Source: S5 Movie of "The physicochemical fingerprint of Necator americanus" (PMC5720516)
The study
The authors examine the outer surfaces of the infective third-stage (L3) larva of the human hookworm Necator americanus. The L3 is enclosed in a loose sheath, the retained cuticle of the previous (L2) stage, with the L3's own cuticle underneath. They film larvae on clean or coated glass at two temperatures, then study the surfaces with microscopy and chemical analysis.

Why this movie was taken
It is one of a set comparing glass with and without poly-L-lysine (a positively charged polymer) at 20°C and 37°C. Here, many axenic L3 larvae in water lie on poly-L-lysine coated glass at 37°C, chosen to mimic contact with a human host. Single panel, transmitted-light, greyscale, inverted microscope; no stain or fluorescent marker. 4x, 10x and 20x objectives were available; the one used is not stated. No clock or scale bar is visible in the frames supplied; the frame interval is not stated, and many frames are duplicates.

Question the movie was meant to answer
How do the larvae and their sheaths behave over time on this coated surface at 37°C?

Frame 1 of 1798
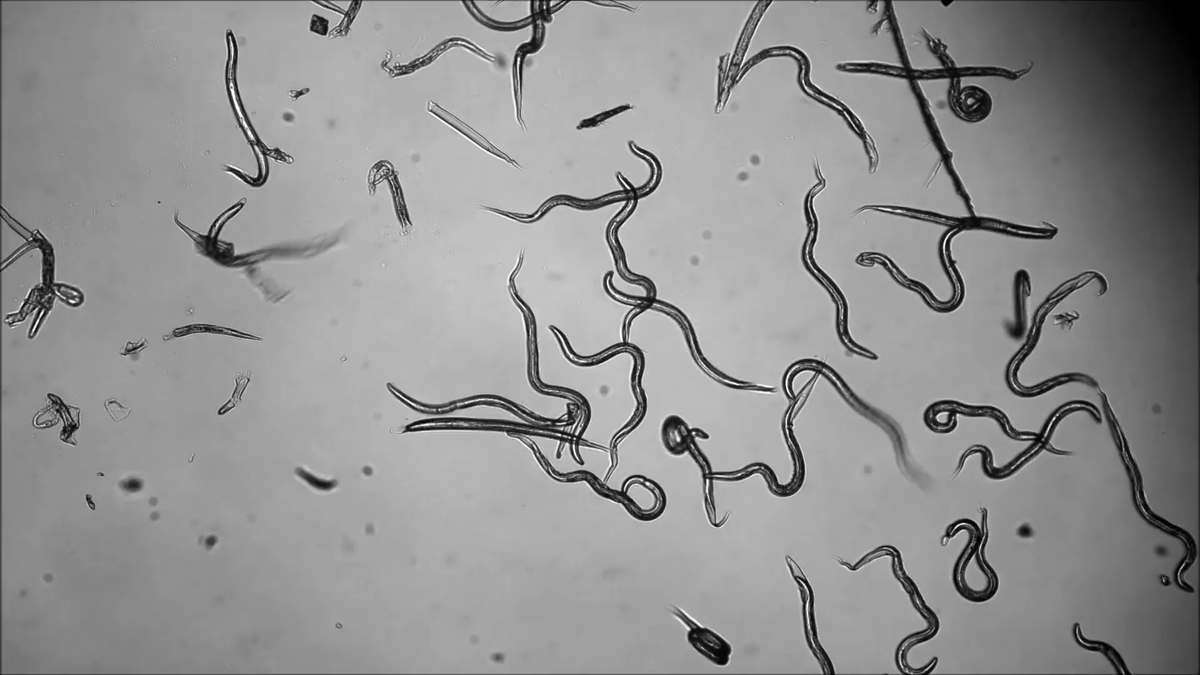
These are infective hookworm larvae, a non-feeding stage that lives on stored reserves until it meets human skin. Each L3 is a pressurised tube: in nematodes generally, longitudinal muscles along the dorsal and ventral sides contract alternately against internal fluid pressure and a flexible cuticle, throwing the body into waves. Around it lies the dead L2 cuticle, a loose sheath that protects the larva in soil but must be shed or left behind as it invades. Warmth is a known activating cue for hookworm larvae. The coating adds a second test: poly-L-lysine should hold a negatively charged surface by electrostatic attraction, so a stuck sheath could either trap the larva or give it an anchor to pull against.

The population is already mixed. Many larvae hold sinuous bends or tight coils, postures consistent with active muscle, though one frame cannot prove movement. Several are still at least partly sheathed, with clear, pointed sheath extending past the denser body. A hollow, transparent tube and crumpled pieces nearby are probably cast sheaths and fragments, so some shedding or damage likely preceded this frame. One larva's blurred end is either lifted off the glass or moving, while the rest of its body stays sharp.

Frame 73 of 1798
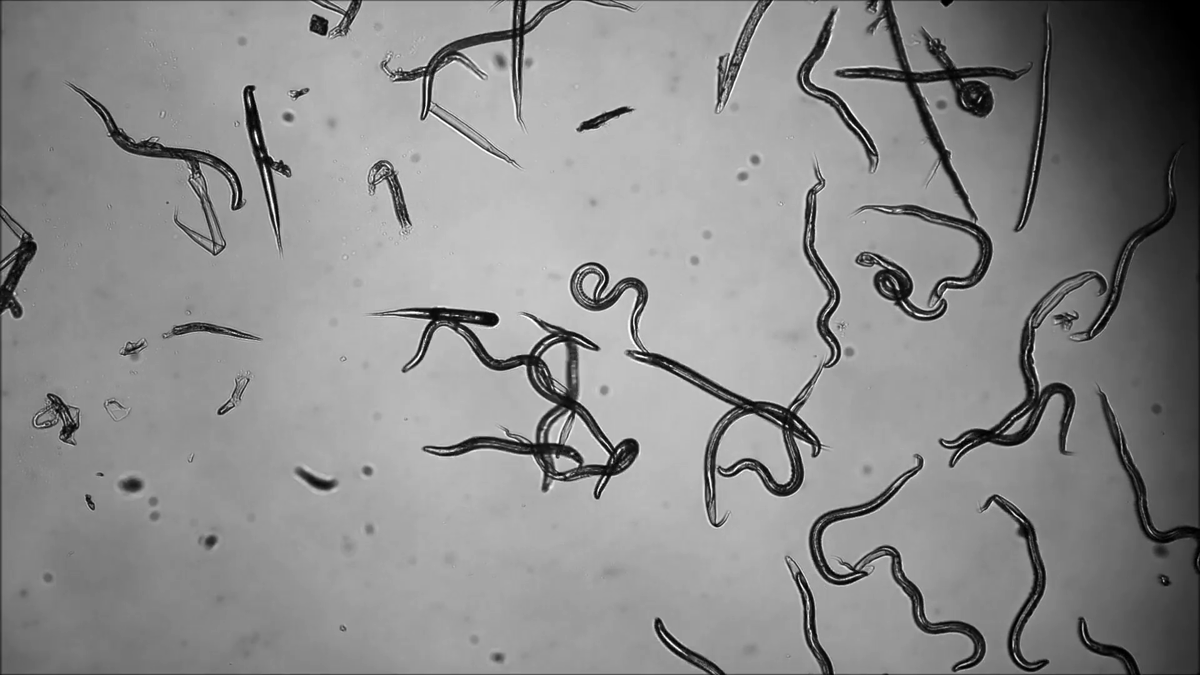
The larvae's muscles are working hard at 37°C, yet many animals seem to be held by the sheath. Across the field their bodies bend, coil and straighten, and a few larvae enter from outside, so free crawling or swimming is still possible.

Beside the central cluster, one larva's clear, hooked sheath end stays put while its denser body unwinds from a coil and swings into an arch. A sheathed larva on the right likewise writhes about a clear, hooked end that barely moves, and a third flexes around a kinked, transparent tube. The tethered part is dead cuticle, so each bend pulls the living body against a fixed point. Cast sheaths and fragments also hold position as larvae sweep past. This fits electrostatic adhesion to poly-L-lysine, though only the uncoated comparison could show that the coating is responsible.

No larva clearly leaves its sheath here. The coiled larva at upper right keeps its shape, so coiling alone does not prove activity.

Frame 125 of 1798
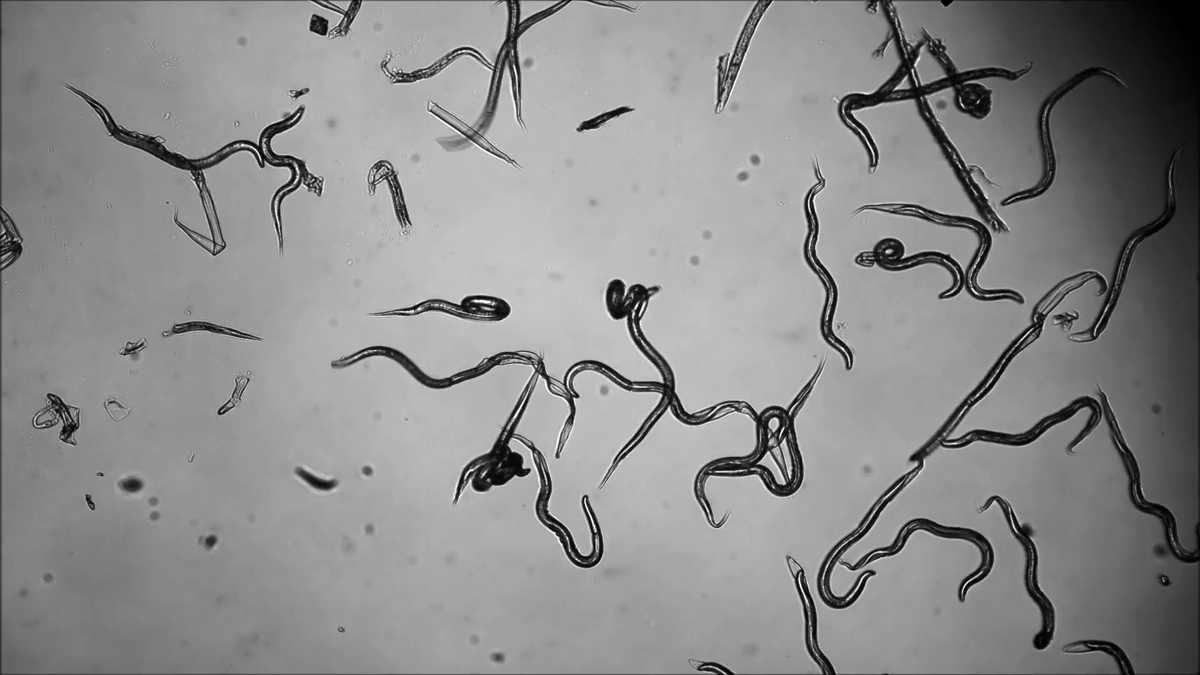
The larvae keep generating strong bends, but many of their sheath ends stay anchored, so the work goes into twisting and stretching more than travel. Left of centre, one larva throws a loop and then reaches outward, while the pointed tip of its clear, twisted sheath stays put. The emptied-looking length suggests that the living body has slid forward inside its sheath or is partly out of it, but no complete exit is visible. On the right, another larva draws out nearly straight from its fixed, hooked sheath.

Several stiff-looking larvae turn out to be alive: three near-straight ones become sinuous or looped. Nematodes bend dorsoventrally, so a dark rod that opens into a loop beside a stationary sheath tip was probably a bend seen edge-on, revealed when the body rolled.

In the centre, a tight knot forms and persists with pointed ends projecting from it. Entanglement is therefore a second possible restraint, besides adhesion to poly-L-lysine.

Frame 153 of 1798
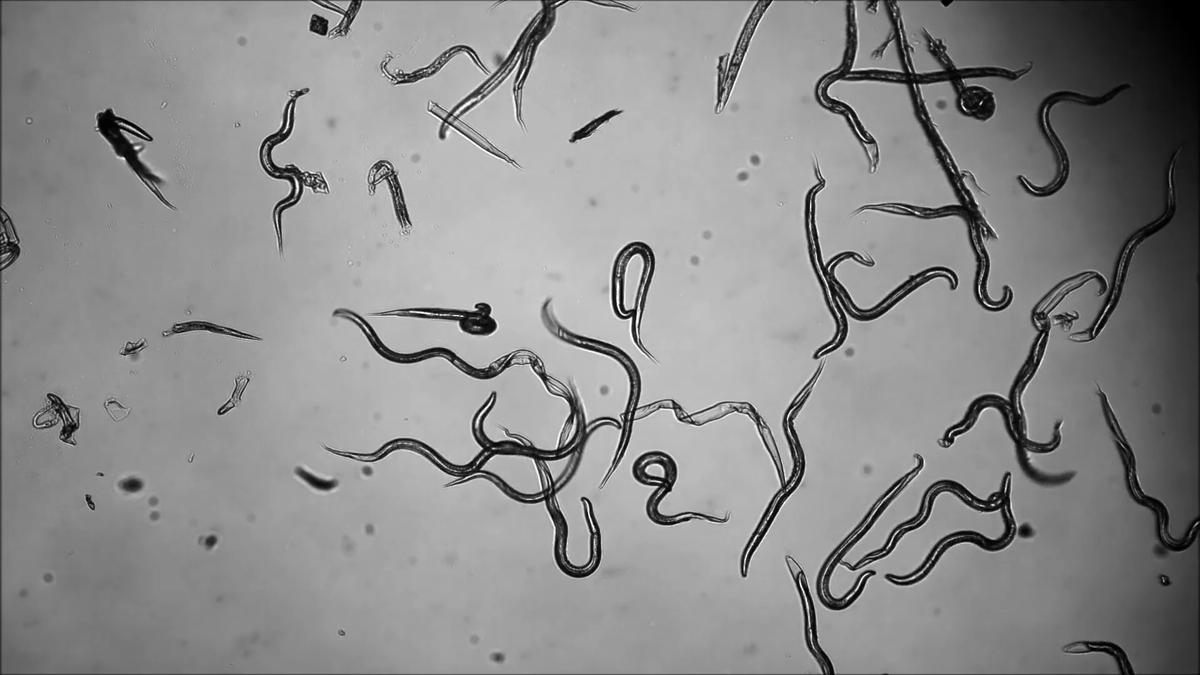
The larvae's pulling now begins to separate living body from sheath. In the central cluster, one larva arches and loops away from its twisted sheath, and the clear, empty length behind it grows while the tube stays in place. By the end, its trailing end lies at or near the sheath's open end, so this is probably exsheathment nearing completion, although overlapping bodies hide the final break. The held sheath likely resists being dragged along, letting muscular thrust slide the body out. Nothing here separates adhesion to the coating from snagging on neighbours.

Entanglement proves reversible: the central knot I described as persistent loosens and draws out into sinuous bodies, and the neighbouring coil and loop also resolve into separate larvae. Two pointed sheath tips there barely move, so their owners remain tethered.

Anchorage can apparently fail, too. The larva with the kinked tube at upper left folds against it, then late in the interval its previously fixed pointed end is displaced. The right-hand hooked sheath still holds.

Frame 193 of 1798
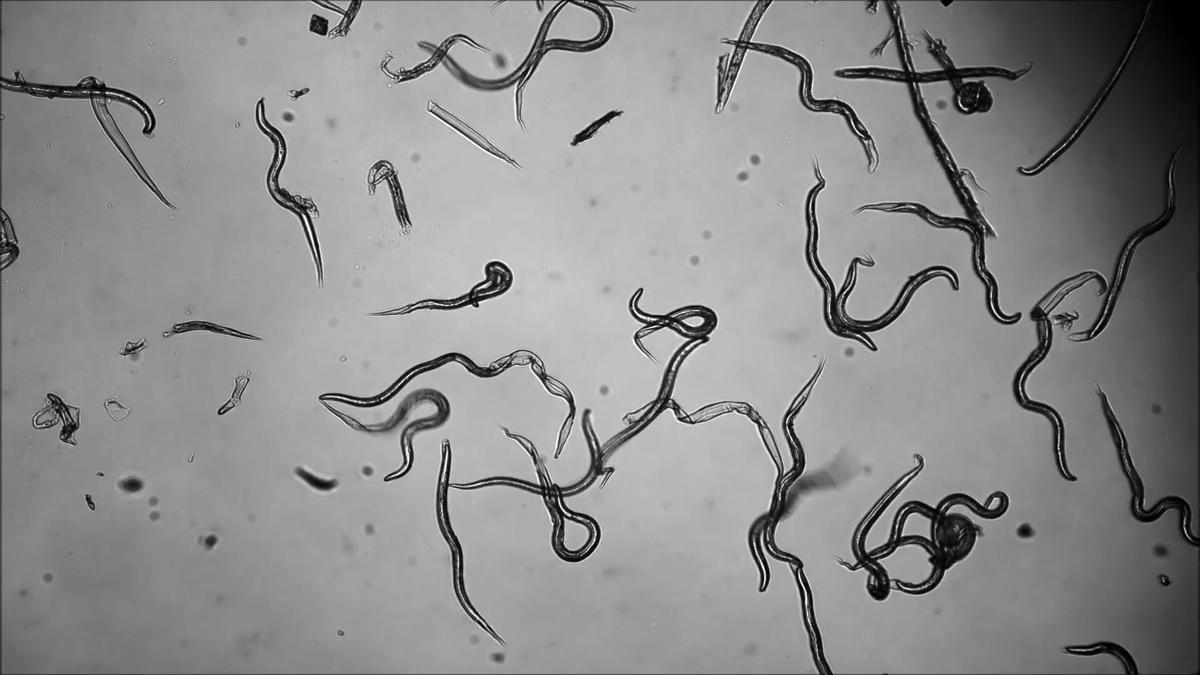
The larvae's thrust is now leaving an empty shell behind, in the centre. There, the long twisted tube shows a ragged open end with no tail inside, and larvae merely cross it. Exsheathment there now looks complete, though I cannot say which larva left it.

At the left edge, a tightly folded larva springs open early in the interval and stretches outward across the mouth of another long, clear sheath, whose tapered tip has not moved. Its body continues on both sides of that mouth, with crumpled cuticle lying along it, so it may be caught on a cast sheath and not leaving its own.

Other animals are still tethered. One near the top right swings its body aside while its clear tip holds, and the hooked sheath holds as well. Anchorage fails below the centre, where the curled larva that had been held by its clear hooked tip uncoils and leaves early in the interval. It deposits no tube, so it broke its grip on the glass without shedding.

Entanglement also shifts: one larva draws clear of the central cluster, while a new knot forms at lower right. Collisions probably both trap larvae and give them something to pull against.

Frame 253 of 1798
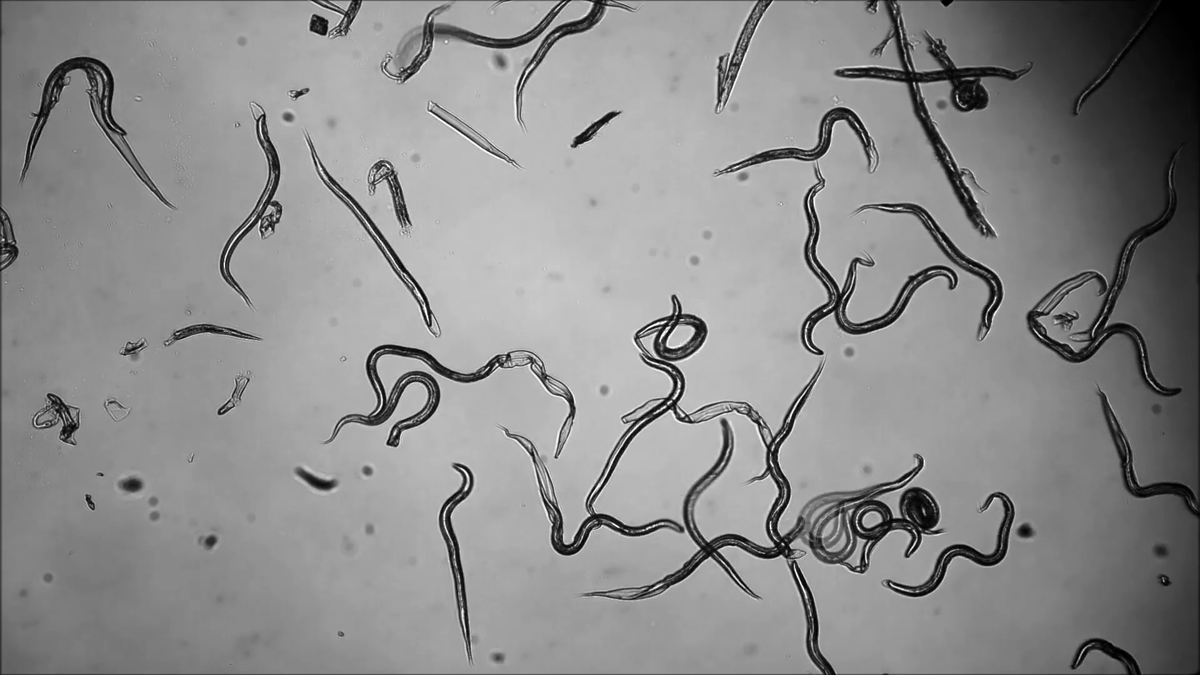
The larvae are spending most of their effort pivoting about held sheaths, and no new animal clearly breaks free. At the left edge, the larva swings and then folds into an arch over the mouth of the fixed clear sheath. Its head and its narrow tail both lie outside the tube, and a crumpled stretch of sheath runs along its flank. It is therefore probably a larva snagged on another animal's cast sheath, and not the owner still leaving it. Near the top, another larva keeps its clear end in place while its opposite end sweeps through a wide arc, and the hooked sheath's owner also swings to the opposite side.

Sheath wear alone does not immobilise a larva. The previously coiled animal left of the central cluster quits its spot early, and what is probably the same larva ends up nearly straight, well away, with a clear tip still attached.

The lower-right knot first sheds a sinuous larva, tightens, then opens into separate coils. Beside them one body thrashes fast enough to blur while its hooked end holds, so escaping the tangle leaves that tether intact.

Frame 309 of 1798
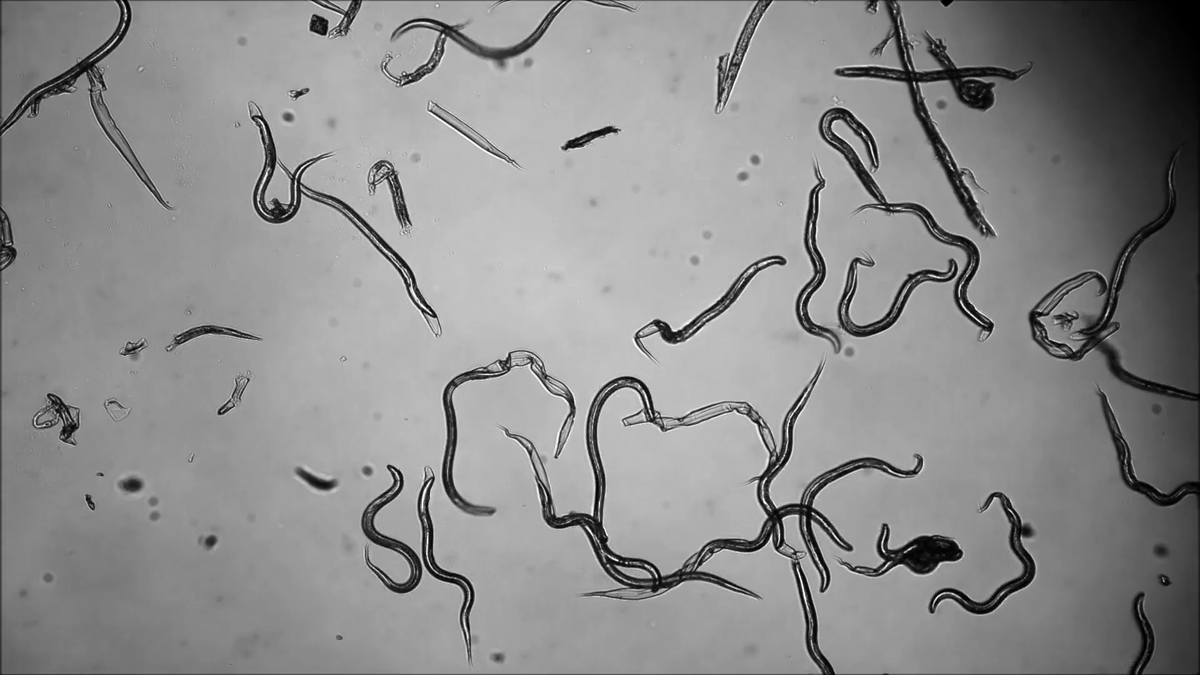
The larvae keep thrusting at full strength, and the held sheaths turn that thrust into pivoting; I see no new complete exsheathment. Above the central cluster, the coiled larva unwinds, doubles into a tight hairpin, then extends again, all about a clear bent tip that never shifts. The larva at lower right that blurred earlier opens from loops into a broad arch, its hooked end still fixed. At the left edge, the larva swings outward until its body spans the sheath mouth on both sides, so it is probably gripped partway along its length.

The near-straight larva at upper left also proves alive, flexing and sweeping its free end while its clear end holds.

Restraint by neighbours remains reversible. Left of centre, a larva entangled with a tethered one slips away, whereas at lower right an unwinding larva joins the tight coil to form a denser knot. In the centre, the long tube stays clear and open-ended, supporting completed exsheathment there.

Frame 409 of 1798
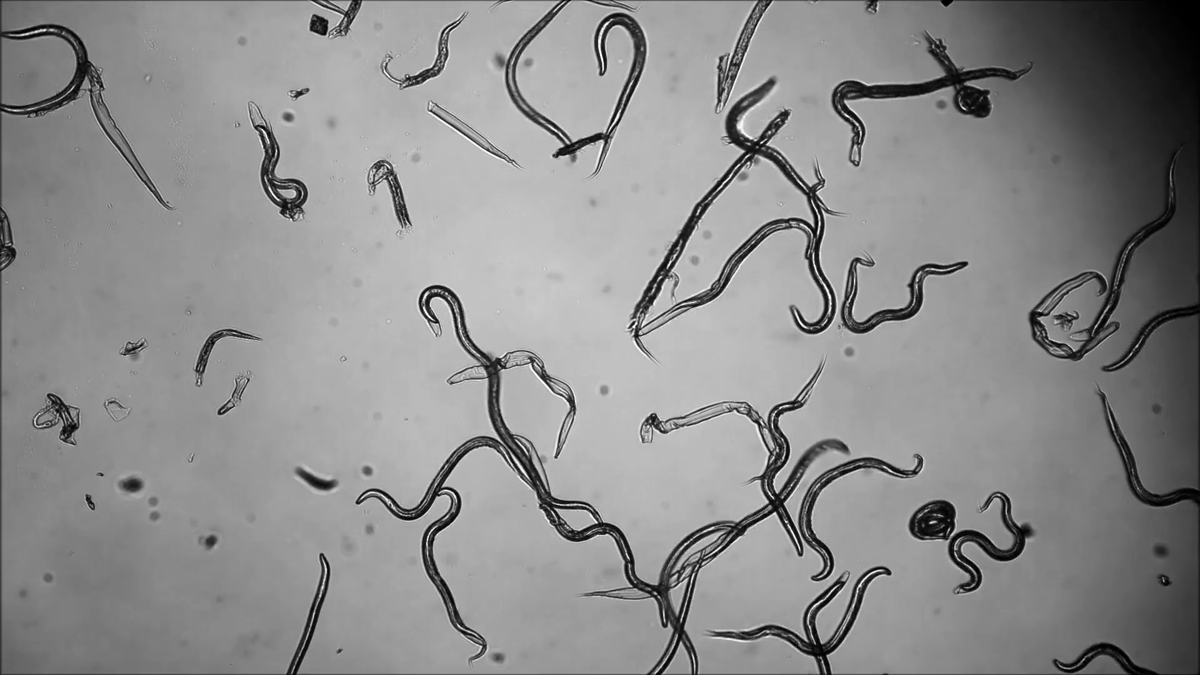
The larvae's pulling now yields the clearest complete exsheathment so far. Left of centre, the larva tethered to the twisted sheath stretches out, then frees itself early in the interval, leaving the whole tube in place and open-ended. The freed animal briefly tangles with a neighbour and separates, so it remains vigorous without its sheath.

The long central tube, already empty when the interval began, now catches a passer-by. Another larva's end hooks its open mouth early on, tugs at it, then separates, leaving the mouth crumpled while the rest of the tube stays put. A cast sheath can therefore snag larvae that never wore it.

Above that tube, a third larva first bunches up, then extends, and the clear length behind it grows while its bent tip holds. Its living body is probably sliding forward, as the anchored sheath resists following.

Other tethers, including the left-edge sheath, still hold their larvae. At lower right, a larva leaves the dark knot, and what remains proves to be a tight coil, previously seen edge-on.

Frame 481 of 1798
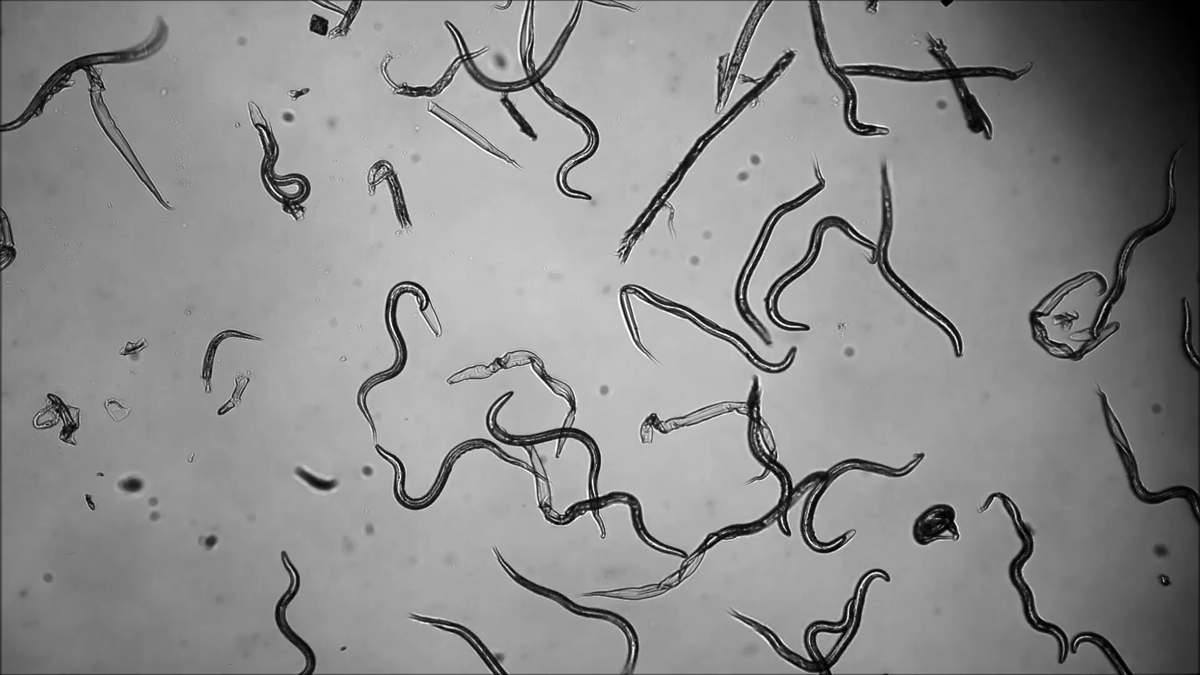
The larvae now pull on one another as well as on their sheaths, and this time the added load coincides with a broken anchor. Above the central tube, two tethered larvae twine together, stretch into a taut bridge, then separate, and both pointed sheath ends hold. The clear tube of one swings about its bent tip to the other side, so its grip is probably local, near the tip, and the rest acts as a flexible hinge. Its clear length does not grow further, so the forward sliding I inferred has stalled or partly reversed.

Beside the central tube, the larva whose pointed tip had held since the start is not so secure. Two neighbours push their heads against that tip in turn, and soon afterwards it lifts and swings to the opposite side.

Anchorage fails elsewhere too. At the top, a larva sweeps round, then travels with its pointed end displaced. Left of centre, a fully sheathed larva, with a clear pointed tail and a clear front cap, draws out of the tangle. Its cap then lengthens as the head withdraws, so the body slides within the sheath.

At the left edge, the larva still pivots at the fixed sheath's mouth. The upper-right coil becomes a thick rod, either opening or rolling edge-on.

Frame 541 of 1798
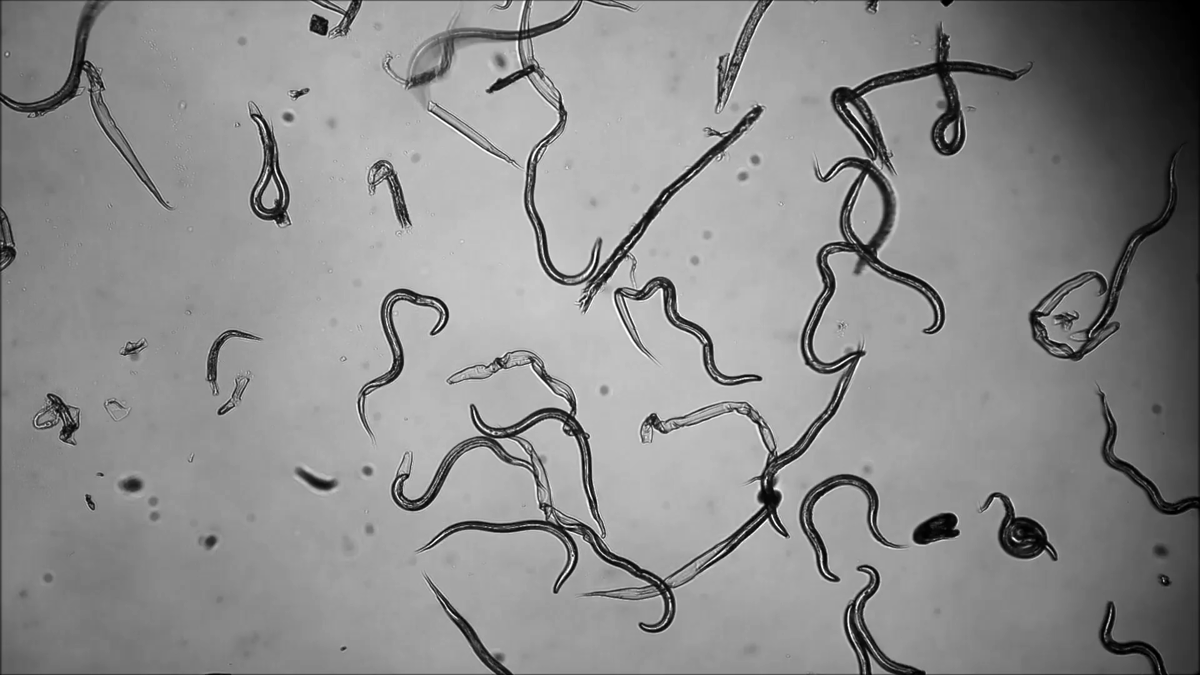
The larvae are still thrusting at full vigour, but I see no new complete exsheathment: held sheaths keep turning the effort into pivoting. Above the central tube, one larva pulls nearly straight, meets its neighbour again and then relaxes into waves, while its bent clear tip and hinge stay put. Below it, the larva lying across the empty tube's closed, pointed end swings its own clear-tipped tail to the opposite side, with another larva's end balled against it. It wears its own sheath, so it is at most snagged there.

Left of centre, the clear cap on one larva is no longer evident, while one now shows on its neighbour. The bodies are probably sliding back and forth inside loose sheaths, so clear length alone is a poor measure of progress.

Adhesion is selective. The long, frayed rod shifts without bending when a larva hooks its end, so it is probably inert and only weakly held. At upper right, by contrast, a dark rod opens into a loop, revealing a living larva.

